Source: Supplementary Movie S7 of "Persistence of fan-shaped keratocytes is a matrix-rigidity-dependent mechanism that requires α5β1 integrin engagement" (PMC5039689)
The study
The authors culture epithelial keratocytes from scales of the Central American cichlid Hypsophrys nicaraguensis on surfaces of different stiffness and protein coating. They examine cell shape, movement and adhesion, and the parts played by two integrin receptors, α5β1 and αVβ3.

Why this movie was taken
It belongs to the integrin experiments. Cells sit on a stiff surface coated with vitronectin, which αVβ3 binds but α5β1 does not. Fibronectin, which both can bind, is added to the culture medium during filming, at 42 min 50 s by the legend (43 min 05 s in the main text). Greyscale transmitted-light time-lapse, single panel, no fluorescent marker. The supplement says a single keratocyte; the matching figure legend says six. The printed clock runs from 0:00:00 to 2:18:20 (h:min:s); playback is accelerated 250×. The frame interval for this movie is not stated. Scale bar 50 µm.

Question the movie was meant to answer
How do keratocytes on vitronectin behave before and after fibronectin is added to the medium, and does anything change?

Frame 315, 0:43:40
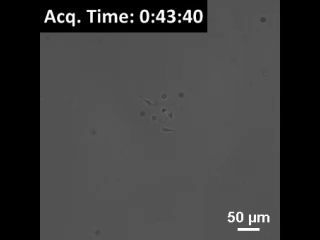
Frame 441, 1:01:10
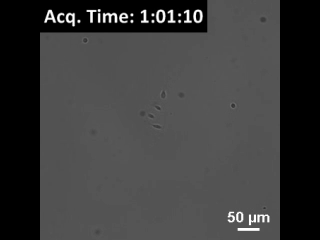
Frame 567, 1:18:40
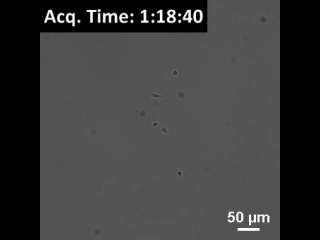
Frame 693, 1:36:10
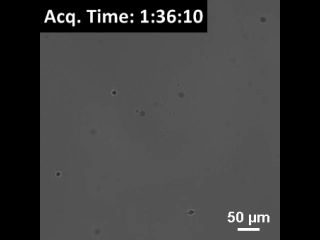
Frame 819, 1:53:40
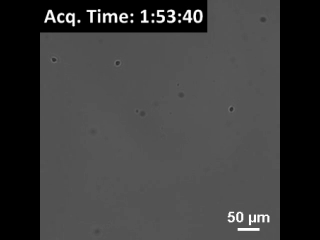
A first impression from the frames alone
Two keratocytes approach closely, then depart in opposite directions: possible contact-triggered switch to gliding. Seen: between 1:15:00 and 1:18:55 the lower flank cell moves about 35 µm toward the lowest cell until their bodies are only about 23 µm apart. By 1:22:50 they are about 100 µm apart, the lower flank cell having reversed and the lowest cell having moved off the other way. The lowest cell's change to fast compact gliding falls in this interval. Known: contact inhibition of locomotion makes colliding cells repolarize away from each other. Inference: thin fronts reaching 12-15 µm ahead of the body, as the averaged glides suggest, could have touched, so a collision may have set the direction of both cells and helped start the lowest one. The notes read this cell's start as an individual threshold. Against it: the same two cells were at least as close (about 20 µm) at 0:59:10 without leaving, so contact alone is not sufficient.

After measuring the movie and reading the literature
Two fish cells meet, then part ways
Two fish skin cells pass within about 23 µm of each other and then crawl apart, but most other close passes in the same group led to no departure, so a collision is not shown to have set them moving.

The decisive comparison, start times of isolated against touched keratocytes after fibronectin, cannot be made in this movie: only six cells, one cluster, and fronts too faint to resolve. What follows is one event judged against the others in the same field.

The meeting is real. The flank cell (cell 5) closes on the lowest cell (cell 4) from 51 to 23 µm by frame 569, and they are 103 µm apart by frame 597. There is no drift, and the tracks agree with Fig 5J. 'Reversal' is too strong. Cell 5 turns in one clockwise arc that began at 51 µm, at 47°/min; it slowed to 14°/min on final approach and rose to 49°/min at closest approach. Cell 3 looped faster, up to 75°/min, with no tracked cell within 90 µm. Whether cell 5 was gliding before or after closest approach depends on the speed threshold, although it was compact beforehand. Cell 4 kept a steady heading through the encounter, but its slow drift was within its usual wandering; sustained gliding came 1-2 min later.

The trigger idea finds no support in counts. Of 19-20 cell-approaches closer than 25 µm after fibronectin, 2-3 were followed by that cell's start within 4 min, and starts per cell-minute were the same near and away from approaches. Across six cells, neighbours before starting were no closer than by chance (p = 0.56-0.97). Two of six cells started with none within 33 µm, one in step with cell 4. This same pair had come as close three times without leaving.

Evidence on the other side must be stated. Six cells is low power. Cell 6 started after its closest approach of all. Cell 4 left directly along the axis away from cell 5, and, unlike the other five, it was rarely close to a neighbour: only 8% of post-fibronectin time within 25 µm. In srep34141-s6.mov (poly-lysine plus fibronectin) both stationary cells touched by a crawling neighbour later polarised. Those departures were not cleanly away from contact and fell within the fibronectin adsorption period of Fig S3c. The lone cell in s5 started without contact.

The paper plots the paths, does not discuss the encounter in passages read, and says migrating cells touching neighbours were neglected. The nearest opened result is avoidance between gliding keratocytes on soft gels (PMC6396918).

Judgement: independent starts in a crowded group, about 70%; contact contributing to the start, about 20%. Cause untested.

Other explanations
A. Contact-triggered start or contact inhibition of locomotion. About 20%. For: cells 4 and 6 start within 4 min of a close approach; departure axis of cell 4; cell 5's turn rate rises at closest approach. In srep34141-s6.mov 2 of 2 touched cells polarise. Against: 16-17 of 19-20 cell-approaches had no start within 4 min; equal start rates. In s6.mov the departures are not cleanly away from contact: cell L 39-64° off the axis, cell B under 2.2 µm displacement for 6 min, then 15-66° off.
B. Contact or proximity alters direction only (cell 5 steers round cell 4). Compatible with A or with the main reading, and not excluded: perhaps 30% as a contribution to the second half of the arc. Against: comparable turning before the approach, and cell 3 looped at up to 75°/min with its nearest tracked cell over 90 µm away.
C. Avoidance before touch through substrate strain (PMC6396918). Under 5%: reported on 1-7 kPa gels, rarer on the stiffer; this surface is stiff.
D. Tracking swap or stage artefact. Under 3%: zero drift, bodies separate at frame 569, tracks agree with Fig 5J.

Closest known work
PMC6396918 (opened) is the nearest: pairs of fish keratocytes on soft gelatin turn before touching (53% of pairs on the softer gel, 20% on the stiffer) and scatter. Same: two keratocytes approach and move apart. Differs: cells already gliding, compliant gels, elastic interaction, no start of motility.
PMC5039689 (source, opened): FN starts migration of stationary cells; contact effect not reported in the passages read.
PMC4398973, PMC4552721, PMC5988567 (abstracts only): contact inhibition of locomotion in fly hemocytes and neural crest.
Left as new: only the untested idea that touch helps start a stationary keratocyte after FN; not found in these limited searches, and not shown here.

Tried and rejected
Seeing lamellipodia by background subtraction and local variance: resolution and compression prevent it; body spacing at visible contact was taken from srep34141-s6.mov (23-28 µm). Distance test before start: null under the rules tried. A first onset rule gave a low value (fraction 0.0) for cells 1 and 6 and 0.40-0.73 for the other four, so single cells depend on the rule. Approach-to-start rate: equal near and away. Direction away from contact in s6.mov: not clean. Claim that cell 4 was already departing before the approach: withdrawn, within its own wandering. Synchrony of cells 2 and 4 (speed correlation 0.89): not pursued, one pair of 15. Re-entering gliders at frames 785-855: stay far apart, uninformative. A check failed and was rerun as a check.

